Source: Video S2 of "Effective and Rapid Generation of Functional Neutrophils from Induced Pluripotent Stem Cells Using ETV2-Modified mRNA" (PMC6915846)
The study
The authors transfect human induced pluripotent stem cells (hiPSCs) with ETV2 modified mRNA, grow the progeny as myeloid progenitors, culture these with G-CSF and the retinoic acid agonist Am580 to make neutrophils, and test the behaviour of the resulting cells.

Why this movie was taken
It belongs to the migration assays, which compare vehicle, fMLP and IL-8. Cells stained with calcein AM sit on fibrinogen in a microfluidic device; here the chemoattractant is probably 1 µM fMLP. Left: transmitted light. Right: the same field in fluorescence (cells white), with automated tracking lines in yellow; the small orange-red marks on cells are not explained. 10× objective, one frame every 30 s; the printed clock (min:s) runs from 01:00 to 44:30. Scale bar 100 µm. The position of the chemoattractant source is not marked.

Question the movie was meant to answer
Do these cells move in this condition, how fast, and does their movement have any preferred direction?

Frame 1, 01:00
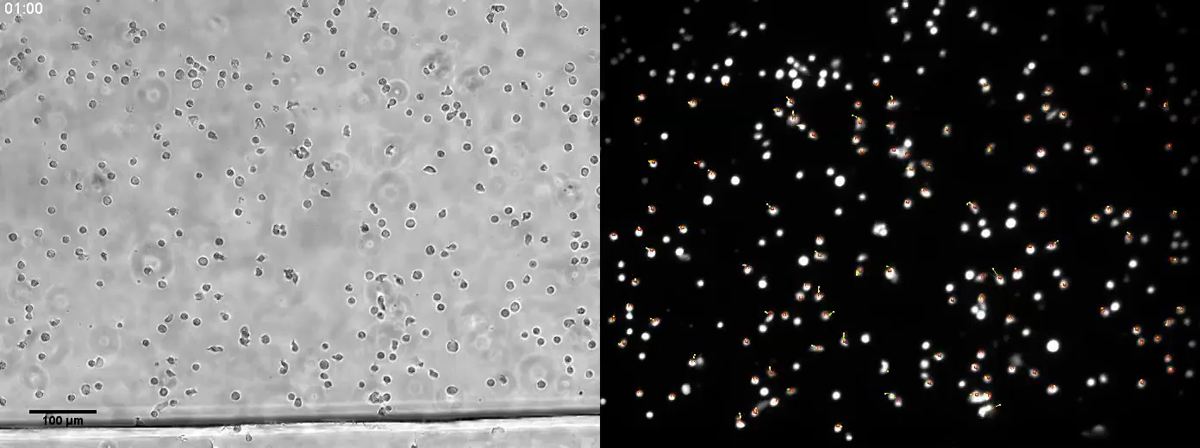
These are living human neutrophil-like cells made from iPSCs, settled on fibrinogen beside a wall of the microfluidic chamber. Their esterases convert calcein AM into a trapped fluorescent dye, so the signal reports live cells with intact membranes but says nothing about how mature they are. In blood neutrophils, β2 integrins such as Mac-1 grip fibrinogen. fMLP, a bacterial-type peptide, acts through the Gi-coupled receptor FPR1, driving Rac-dependent actin growth at the front while RhoA and myosin contract the rear. A gradient can steer that polarity, whereas uniform stimulation speeds up movement without giving it a direction. The experiment asks whether these derived cells have this machinery, assuming fMLP is indeed the stimulus here.

At 1 min the population is mixed. Many cells, about 10 µm across, are still round and compact, as expected of unpolarized or weakly attached cells, while others are already elongated or irregular, suggesting that they have begun to spread and polarize. Short tracks, the longest near 20 µm, suggest that some are already crawling, although settling or residual flow could contribute this early. Many bright, round cells carry no track and may be unresponsive, immature or simply excluded by the software. One minute of tracking is too short to establish a preferred direction.

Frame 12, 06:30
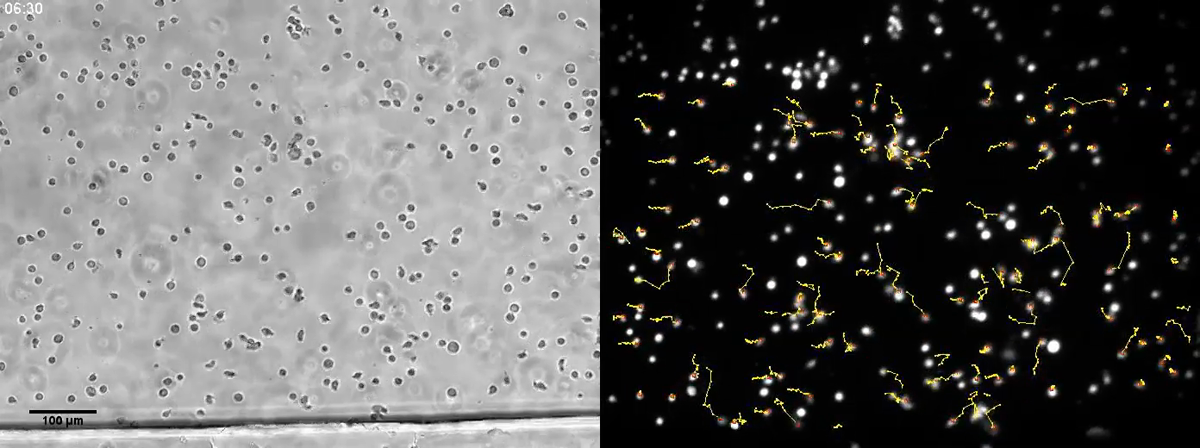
Many of the neutrophil-like cells are now relocating, and some clearly crawl, so these derived cells can polarize and move on fibrinogen. The fastest cell followed without a break covered about 85 µm in 5.5 min, roughly 15 µm/min; most other long paths are under 50 µm and some 40% of cells have gone less than 10 µm. Irregular, changing outlines fit repeated cycles of actin-driven protrusion, adhesion and rear contraction. One cell left a group of three and crawled away from two partners that barely moved.

A shared heading is clear in part of the field. In the third of the field nearest one end, 64 of 69 cells that moved more than about 12 µm went the same way along the wall, toward the far end. The bias is weaker in the middle and absent near the far end.

That heading is not yet proof of gradient sensing. In the biased third, compact round cells creep the same way at about 2.5 µm/min, nearly as fast as their irregular neighbours (about 3 µm/min). Slow residual flow dragging weakly attached cells could explain this, as could weakly polarized cells sensing a source. Flow alone should not fade along a straight chamber, unless cells near the far end grip more firmly; several round cells hold their places among drifting neighbours. Some cells crowd together briefly, which does not by itself show attraction between them.

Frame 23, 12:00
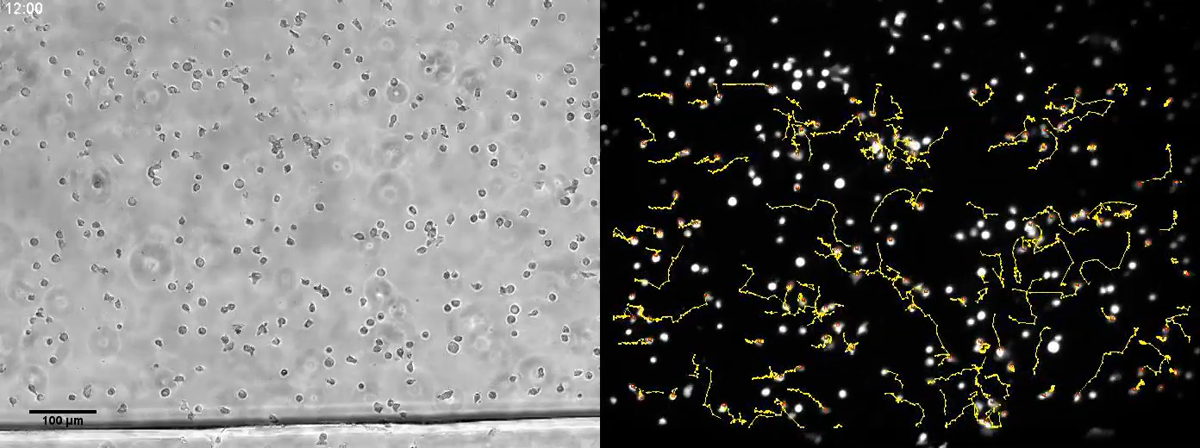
The polarized neutrophil-like cells keep crawling, and some now show persistence. The cell that left its two partners has gone about another 75 µm toward the wall, roughly 13 µm/min. Another turned through a wide arc before meeting a stationary pair, fitting gradual reorientation of the actin front rather than collapse and restart.

The shared heading along the wall persists but is weakening. In the third where it was strongest, 34 of 40 relocating cells still go the same way, and most in the middle do too, whereas near the far end they split evenly. Over the same minutes the creep of bright, compact cells in that third has dropped from about 2.4 to 0.6 µm/min, and one that had slid about 35 µm is coming to rest. A fading flow, or firmer adhesion, would slow cells that way; true crawlers continue.

Tangled tracks mark places where cells meet and mill. In blood neutrophils, LTB4 released by neighbours can organize swarms (PMC7372224), but chance encounters could explain these small groups.

One ruler-straight segment has a real cell behind it: an irregular, spread cell ran about 50 µm along the wall in 1.5 min, over 30 µm/min, then slowed beside two fixed round cells. The other lies exactly on the edge of the tracked area and is probably a tracking artefact.

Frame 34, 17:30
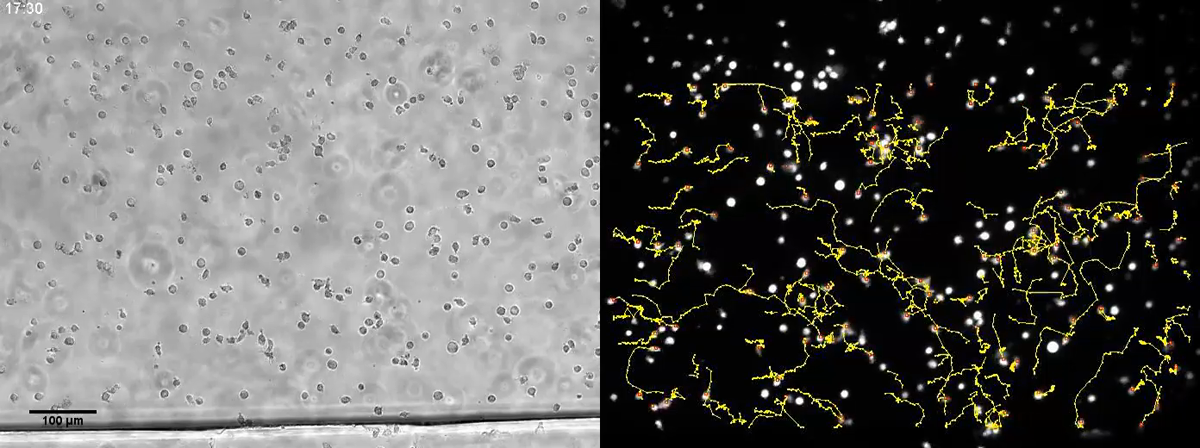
The neutrophil-like cells remain motile at 17:30, but the crawlers mostly alternate between runs and pauses, so their front-rear polarity looks dynamic. One cell left a crowded group, covered about 30 µm in two minutes, then slowed to about 8 µm/min. Another ran at about 20 µm/min to the chamber wall by about 14:00 and has stayed there, perhaps blocked by the barrier or held by adhesion.

Departures from groups argue against strong, lasting capture by neighbours, yet other cells keep doubling back within them, so weak local signalling and confinement both remain possible.

The common run along the wall is giving way to a different pattern. Relocating cells nearest one end still head toward the far end (25 of 34), but those near the far end now mostly head back (22 of 33), and toward-wall moves outnumber away-from-wall moves about 1.7 to 1. A uniform flow cannot push the two ends against each other, so crawling with weak guidance, toward a crowded region or a source, becomes more plausible. The bias is shallow, and many cells still go the other way.

Most round, bright cells nearby remain fixed, but one untracked cell moved away from such a neighbour before the software picked it up, so a missing track does not mean an immobile cell.

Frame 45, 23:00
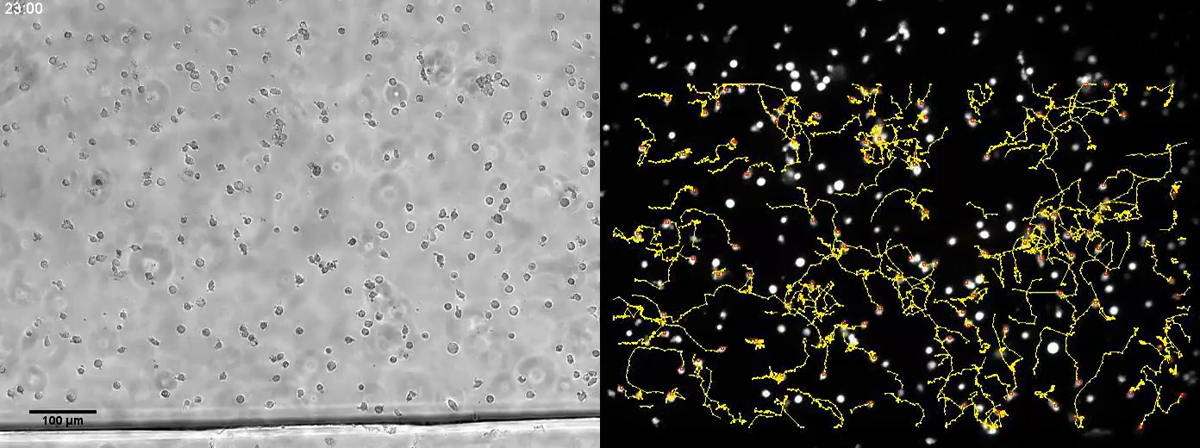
The neutrophil-like cells still run and turn, and some now converge on occupied sites, so signalling between neighbours deserves more weight than I gave it at 17:30. One cell that had moved out from a dense tangle of tracks turned back at about 19:30 and re-entered its edge, covering roughly 30 µm in 1.5 min. Over the same minutes a second cell left the group farther from the wall and crawled about 55 µm in 3.5 min (near 15 µm/min) toward the same tangle.

Elsewhere, an elongated cell joined a few others in a tight clump, and more cells crowded together farther from the wall. LTB4 released by crowded cells could bias Gi-coupled receptor signalling and redirect the actin front, but chance encounters on a dense surface would also produce this. Lasting residence or repeated recruitment would separate the two.

Bright, round cells beside these paths stay fixed: alive, but neither migrating nor drawn in. Headings along the wall are now balanced, so the early common run has gone, but about two thirds of relocating cells move toward the wall rather than away from it. That is a weak bias, not a directed march: it could reflect a distant source beyond the wall or pull from crowded sites, and many individual paths oppose it.

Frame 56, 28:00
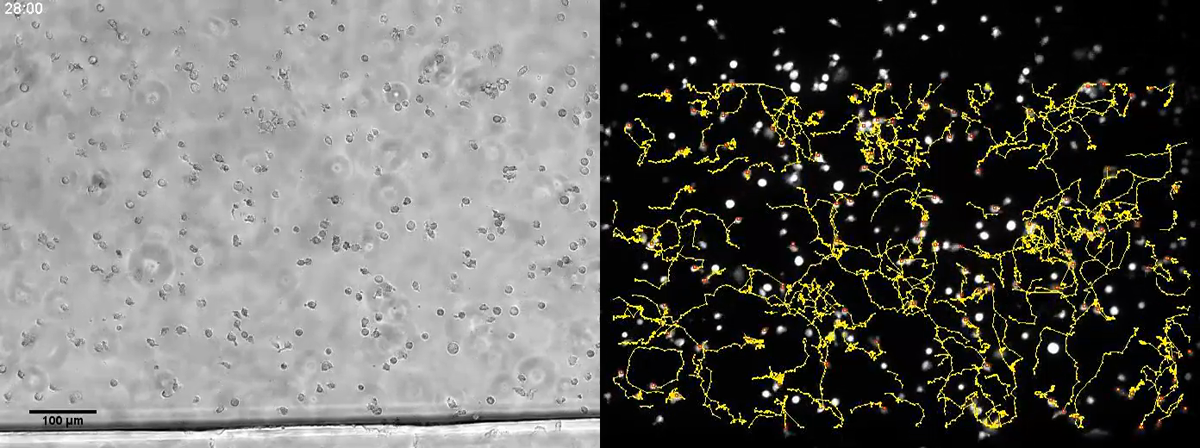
The neutrophil-like cells remain motile, but the tight clump noted at 23:00 has opened, which weakens the case for lasting capture by neighbours. It held together as several touching cells until about 26:00, then loosened, and by 28:00 cells are strung out around the site, some tens of micrometres apart. Contact there was evidently reversible: probably their actin fronts reoriented and rear contraction pulled them free, or any local attractant faded as receptors desensitized.

The other gathering, farther from the wall, behaves differently, still holding bright cells at its core while one leaves its edge and crawls about 40 µm toward the wall. Longer-lived signalling, stickiness or chance crowding could explain that core.

Most bright, round cells stay fixed, but one compact cell beside the clump changes shape: by 25:00 it is drawn out, with a pointed end, and it shifts only about 10 µm before clump cells press against it near 27:30. It polarized before that contact, perhaps in response to signals from the nearby clump or spontaneously, so compactness need not mean permanent incapacity. Relocating cells still favour the wall about two to one, with no preference along it. Fewer cells relocate than at the start: about a quarter now move more than 10 µm in 5.5 min, against more than half initially.

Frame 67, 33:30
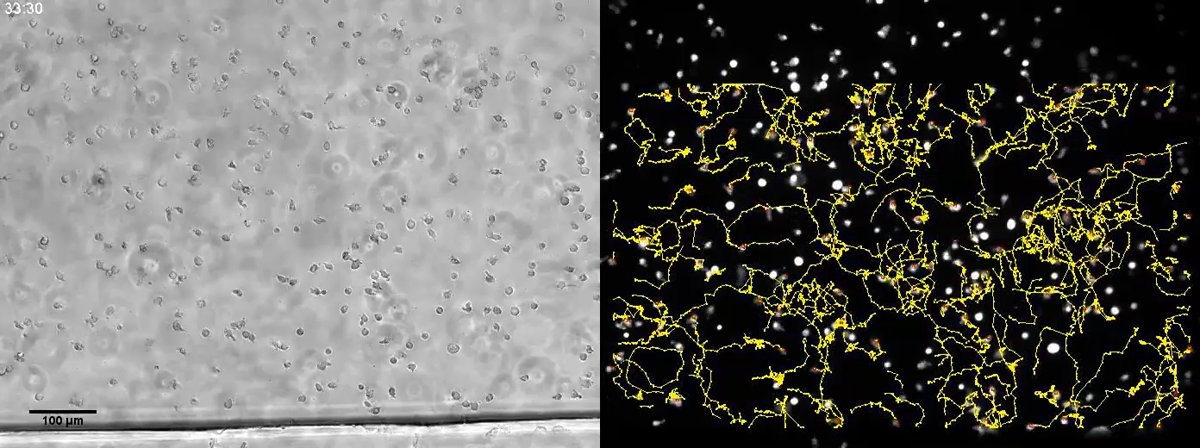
The gatherings keep coming apart, so contact between these neutrophil-like cells looks transient even at the site I thought might last. The bright core of the gathering farther from the wall has loosened since 28:00, leaving separated, spread cells. Near the fixed round cells, several others packed into a tight knot by 30:00-30:30, then stretched and separated by 33:30. Brief LTB4 signalling followed by desensitization could drive such a cycle, but so could collision, short-lived adhesion and renewed crawling.

Individual cells still alternate runs and pauses. One crawled about 35 µm toward the bright, round cells by 30:00, then only crept on and has stopped short of them. A different cell, starting closer, reached the round cells by 29:30 and then slid around them. An elongated cell followed roughly the first cell's route from 30:30, at close to 20 µm/min. It may have sensed something its predecessor left, but one case cannot exclude coincidence.

The round cells did not move when reached, so contact alone does not mobilize them. Headings are now balanced both along the wall and toward or away from it, so the earlier weak pull toward the wall is no longer evident and the movement looks closer to unguided motility.

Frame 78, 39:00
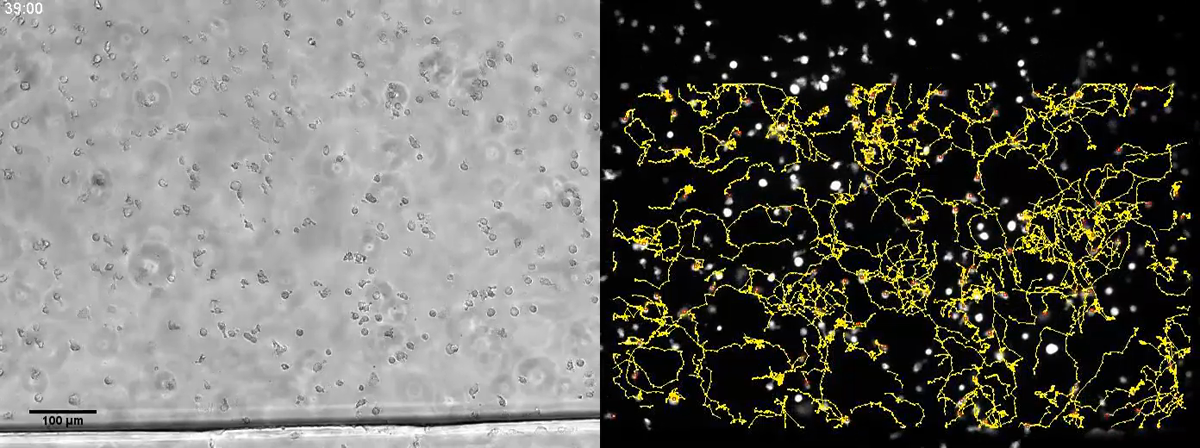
The neutrophil-like cells are still crawling, and two near the middle of the field show how independent their polarity is. One creeps about 20 µm toward the wall between 35:30 and 39:00, while another some tens of micrometres away goes nearly 30 µm in the opposite direction, about 6 and 8 µm/min. Cells so close should sense nearly the same external gradient, so their fronts seem to be set by local or internal cues, though two cells cannot exclude a weak bias.

The cell heading wallward retraces an existing path, a second possible case of following, but chance reuse is likely on such well-travelled ground.

The motor itself has not slowed: another cell ran about 55 µm away from the wall between 33:30 and 37:30, near 13 µm/min, as fast as typical early long runs, and passed close to a stationary compact cell. What has fallen is the share of cells that relocate. About 30% now move more than 10 µm in 5.5 min, against more than half in the first minutes, although part of that early movement was the common creep along the wall. Receptor desensitization, stronger adhesion or a fading stimulus could leave fewer cells running. Headings remain balanced, and most bright, round neighbours remain fixed.

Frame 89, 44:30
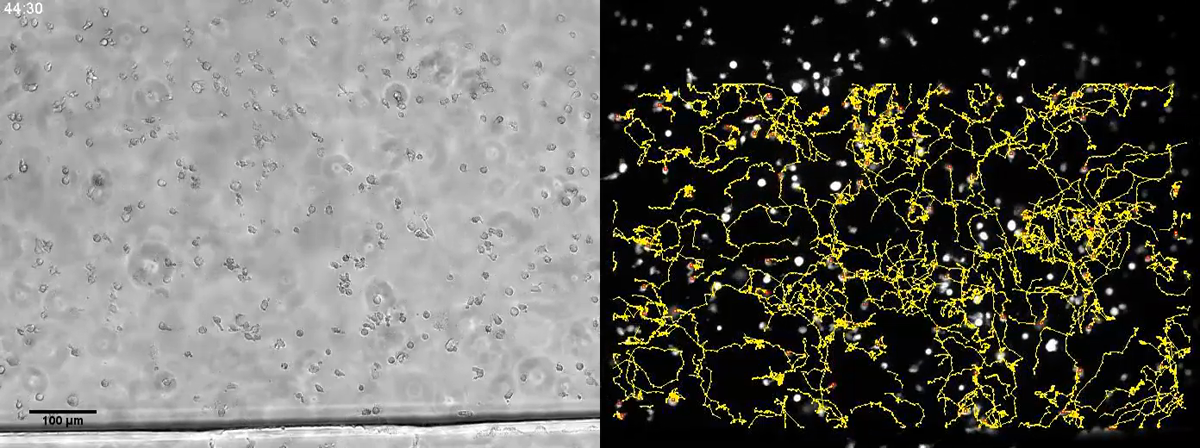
The neutrophil-like cells are still crawling at the end of the recording, so their motility lasts through at least 44 min. One crossed about 60 µm between 39:00 and 44:30, near 11 µm/min, and slid past a compact round cell on the way. The round cell was shifted about 12 µm during the contact, then stayed put once the crawler left: it was probably pushed or dragged, and contact did not set it crawling. Another cell went about 40 µm away from the wall from 41:30 to 44:30 (about 14 µm/min). Such runs argue against a general shutdown; as before, only about a quarter to a third of cells relocate.

Near the middle of the field several cells have again packed together around round neighbours, so gathering recurs after dispersal. Brief LTB4 signalling or chance encounters could explain it.

Long moves in these last minutes run mostly back along the wall (34 of 48), opposite to the early heading, and bright compact cells creep that way too, slowly. A small reversed flow could contribute, so this is weak evidence of guidance.

Overall, these cells show run-and-pause crawling, up to about 15 µm/min in sustained runs, on top of an early common heading that faded, a weak mid-recording bias toward the wall, and many opposed paths. The movie alone cannot assign these to fMLP.

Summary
These living, calcein-loaded cells, made from iPSCs as neutrophils, sat on fibrinogen. Crawling presumably relies on β2-integrin adhesion, Rac-driven actin growth at the front and RhoA-myosin contraction at the rear, as in blood neutrophils. The movie shows the resulting movement, not these molecules.

At 01:00 many cells were round, though some were already elongated. By 06:30 more than half had relocated, and at one end of the field nearly all movers went the same way along the wall, compact round cells included. This shared run weakened by 12:00 and was gone by 23:00. From about 12:00 to 28:00 a weak bias toward the wall appeared, while runs alternated with pauses and reversals. Cells gathered into a clump around 23:00, which opened by 28:00. Another knot formed near 30:00 and separated by 33:30, and packing recurred by 44:30. Neighbours crawled in opposite directions at 35:30-39:00. Fast runs continued to 44:30, but fewer cells relocated. A subset of round cells held their places throughout.

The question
Do they move, and how fast? Yes. Sustained runs reach roughly 10-15 µm/min at every stage, with bursts above 20. Most cells are slower: the median net speed over 2 min falls from about 2.4 to 1.2 µm/min, and the share moving more than 10 µm in 5.5 min falls from 57% to about 30%. Part of the early value is the common creep.

Is there a preferred direction? A weak, changing one. Early, 64 of 69 movers at one end headed along the wall, but compact cells shared the drift, so flow is not excluded. Between 12:00 and 28:00 about 65% of relocating cells moved toward the wall. After that, headings toward and away were balanced until a small, ambiguous return at the end.

The sparser companion movie, probably the vehicle control, also contains crawling cells, so motility alone is not evidence for fMLP. It shows neither bias, though it has few cells. The third movie, probably IL-8, shows a stronger run along the wall, the opposite way, plus a similar bias toward the wall. This fits weak chemotaxis, but the unmarked source, uncertain labels and single fields prevent a firm attribution.

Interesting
1. About two dozen cells, many bright and round, stay within 12 µm from 01:00 to 44:30, some even when crawlers touch them. They may be immature, another myeloid type, or unresponsive. Their persistence is clear; their identity is unknown. Staining for CD16, CD11b and FPR1 after tracking, or sorting before the assay, would test this.

2. The early common run fades within about 15 min and is shared by compact cells. Residual flow or a transient gradient could cause it. I am confident of the drift, not the cause. Inert beads, fixed cells and a dye in the gradient would separate them. Clumps that form and disperse (23:00-28:00, 30:00-33:30) raise a similar choice, between brief LTB4 relay and collisions; a BLT1 blocker and simulated random walkers would test it.

3. Cells spread with time: clearly elongated cells rise from about 21% to 39%, contrast in transmitted light falls by about half, and median calcein signal falls from 161 to 87. Fixed cells followed throughout barely dim, while moving ones lose about a fifth. Thinning by spreading or dye export could contribute; saturation in the brightest cells, bleaching and focus limit this comparison. Measure integrated calcein per cell in z-stacks, with an actin reporter and an efflux inhibitor.

